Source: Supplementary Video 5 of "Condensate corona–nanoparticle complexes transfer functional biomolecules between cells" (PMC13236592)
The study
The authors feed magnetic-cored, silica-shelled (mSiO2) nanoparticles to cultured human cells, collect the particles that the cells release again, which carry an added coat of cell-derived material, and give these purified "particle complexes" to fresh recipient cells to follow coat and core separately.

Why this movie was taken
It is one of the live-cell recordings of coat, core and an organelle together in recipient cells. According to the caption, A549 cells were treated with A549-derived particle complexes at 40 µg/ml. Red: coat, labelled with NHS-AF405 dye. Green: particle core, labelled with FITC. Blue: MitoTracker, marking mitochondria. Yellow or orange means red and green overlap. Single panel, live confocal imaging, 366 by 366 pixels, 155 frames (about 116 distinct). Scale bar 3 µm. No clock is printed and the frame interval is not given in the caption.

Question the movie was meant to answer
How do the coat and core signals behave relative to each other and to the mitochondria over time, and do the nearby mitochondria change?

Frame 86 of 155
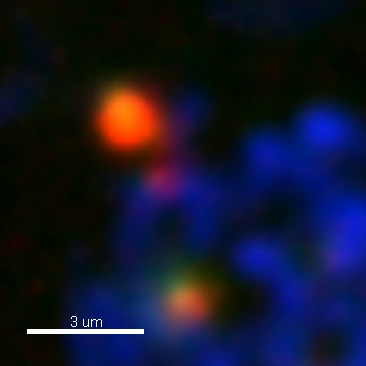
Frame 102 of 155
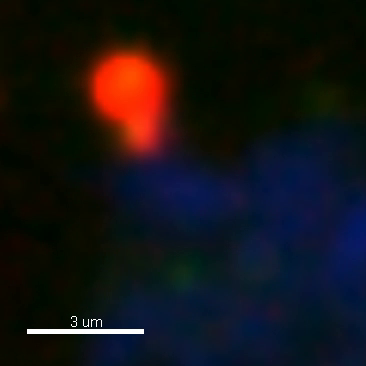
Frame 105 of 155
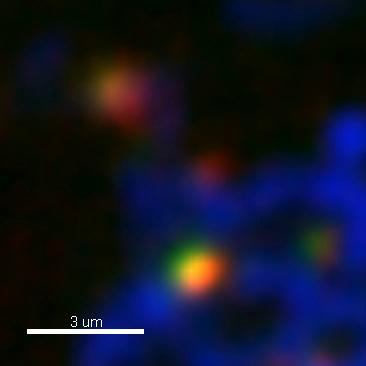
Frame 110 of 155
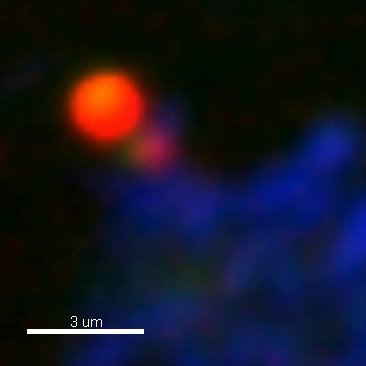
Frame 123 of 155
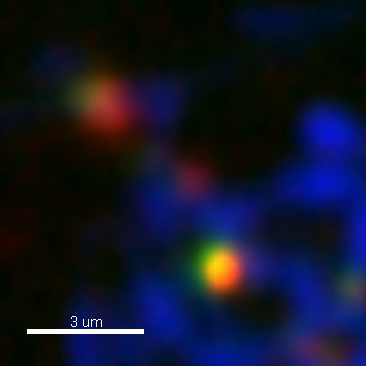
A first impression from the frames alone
A mitochondrial stalk carries coat signal with little core, and the rounded mitochondrion that follows does not. Seen: at frames 86-109 the stalk looks mixed coat plus MitoTracker along much of its length, with almost no core. At frames 105-109 this persists although the main complex's coat is dim, so glare from a saturated neighbour is a weak explanation. Most network mitochondria in the same images lack this coat signal, so general MitoTracker bleed-through is also weak. By frames 142-152 the rounded mitochondrion is almost pure MitoTracker, although a saturated coat lies right beside it. Earlier notes treated the stalk only as a mitochondrion. Inference: coat material, free of silica, may lie along or on this mitochondrion for a time, either in an apposed membrane tubule or the endoplasmic reticulum or transferred to its surface, and then leave. Two structures at different heights could still overlap in projection.

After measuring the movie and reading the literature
Coat-coloured mitochondrial stalk is probably a neighbour overlapping
The red coat colour over the lower part of a mitochondrial finger is real, but in 13 of 13 images fitted it is about what blur from a neighbouring coat-rich particle and patch would give, so neither coat on this mitochondrion nor its later loss is shown, and true contact is not ruled out.

What cannot be tested comes first: this is one stalk in one display video, without z-stack, single-stain control or membrane marker. My one check that stalk and red source differ in height failed (Spearman -0.20, p=0.51, 13 images).

A finger of MitoTracker-stained mitochondrion stands beside a bright particle complex from about frame 86. The first reader saw coat colour along it and none on the rounded mitochondrion that follows, and proposed coat lying on the mitochondrion and leaving.

The colour is there. At frames 88, 92 and 107 the lower stalk is redder than the main complex's halo at equal distance (for example 32-57 against 15-18 at frame 92). Red in network mitochondria does not climb steadily with MitoTracker, and stalk green is no higher than the network's, so neither glare from the main complex alone nor general bleed-through is enough.

But it need not belong to the mitochondrion. Two complexes lie side by side before the window, and removing the halo leaves a second red body beside the main one and a patch below. I fitted halo, satellite and patch while hiding the stalk, then predicted the stalk. The mean error was between -9.2 and 6.0 counts in 13 of 13 images, where coat at 0.35 of MitoTracker would have added 16-27.

The later loss is not shown either. Over halo alone the tip is clean in 2 of 8 earlier images and red in 6. After neighbours are subtracted it lies between -6.9 and 6.5 in all 8, and the rounded body between -3.4 and 8.1 in 5 of 5. A red body persists beside the main complex in those five.

Some measurements go against this. Within the stalk the residual follows MitoTracker at frames 88 (r 0.58), 97 (0.38) and 146 (0.47), though it falls at 112. Satellite and mitochondrion are both sharp at 97 and may touch. The satellite is weak and broad at 107 and 122, widths reach their bound in four images, and starting positions came from the residual. A thin coat thread could hide there.

I hold image overlap at about 70%, a coat thread at 15% and coat on the mitochondrion at 12%. Cause and contact are untested. The source paper already reports coat deposition on mitochondria and cites this video for network remodelling (Supplementary Fig. 37). Endosome-to-mitochondrion transfer has stronger proof elsewhere (PMC6219483). Nothing secure is left as new. Unsaturated z-stacks with a membrane marker would decide.

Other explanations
1. A thin coat-bearing thread (endosomal tubule or ER) beside the mitochondrion, joining satellite and patch: about 15%. For: bridging residual at 88, 117 and 127, 3 of 13 images; the paper shows coat tails from Rab5 compartments (Fig. 4c). Against: held-out blobs alone predict the mean signal; blur could bridge the two.

2. Some coat truly on the mitochondrial surface, for a time: about 12%. For: positive slope with MitoTracker at 88 and 97; the paper reports deposition on mitochondria and slow dispersal (Fig. 5e(ii)). Against: mean residual 0.1 and 6.0 there, against 19 and 27 expected for 0.35 x MitoTracker; slope absent or negative at 92, 107 and 112; no later fall at the tip.

3. Main-complex glare alone: about 2%. Against: excess over equal-distance halo at 88-107.

4. MitoTracker crosstalk into the coat channel: about 1%. Against: network red does not scale steadily with MitoTracker.

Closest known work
PMC13236592 (source, opened): the nearest. Same preparation; reports coat deposition on mitochondria and its slow dispersal (Fig. 5e(ii)), in HEK293 cells. Differs: this stalk in A549 cells is not singled out, and deposition on it is not shown here.

PMC6219483 (opened): late endosomes contact mitochondria and pass lipid and endocytosed proteins to them, by live imaging, 3D-SIM and fractions. Same: endocytosed material at mitochondrial contacts, label spreading and fading. Differs: no particles or condensates; transfer is supported by independent methods.

PMC8076251 (search opening only): sterol transfer at endolysosome-mitochondrion contacts. PMC8429648 (search opening only): lysosomes at mitochondrial division sites.

Left as new: nothing secure.

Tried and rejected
Main-complex halo alone: leaves a real excess. General crosstalk: network red does not scale steadily. Different heights inferred from focus: withdrawn as evidence, Spearman -0.20, p=0.51. 'The tip was already clean': true over halo alone in only 2 of 8 images, so narrowed to the neighbour-subtracted measure. Blob fit to all pixels: partly circular, so replaced by the held-out fit (the first attempt, a check, returned no output). Frames 105-109 as persistence: one held image, with a broader, defocused halo. Rings at 0-3 px from the red mask in a check (97, 112, 127; also 117) were not used. Video 4 was only viewed.

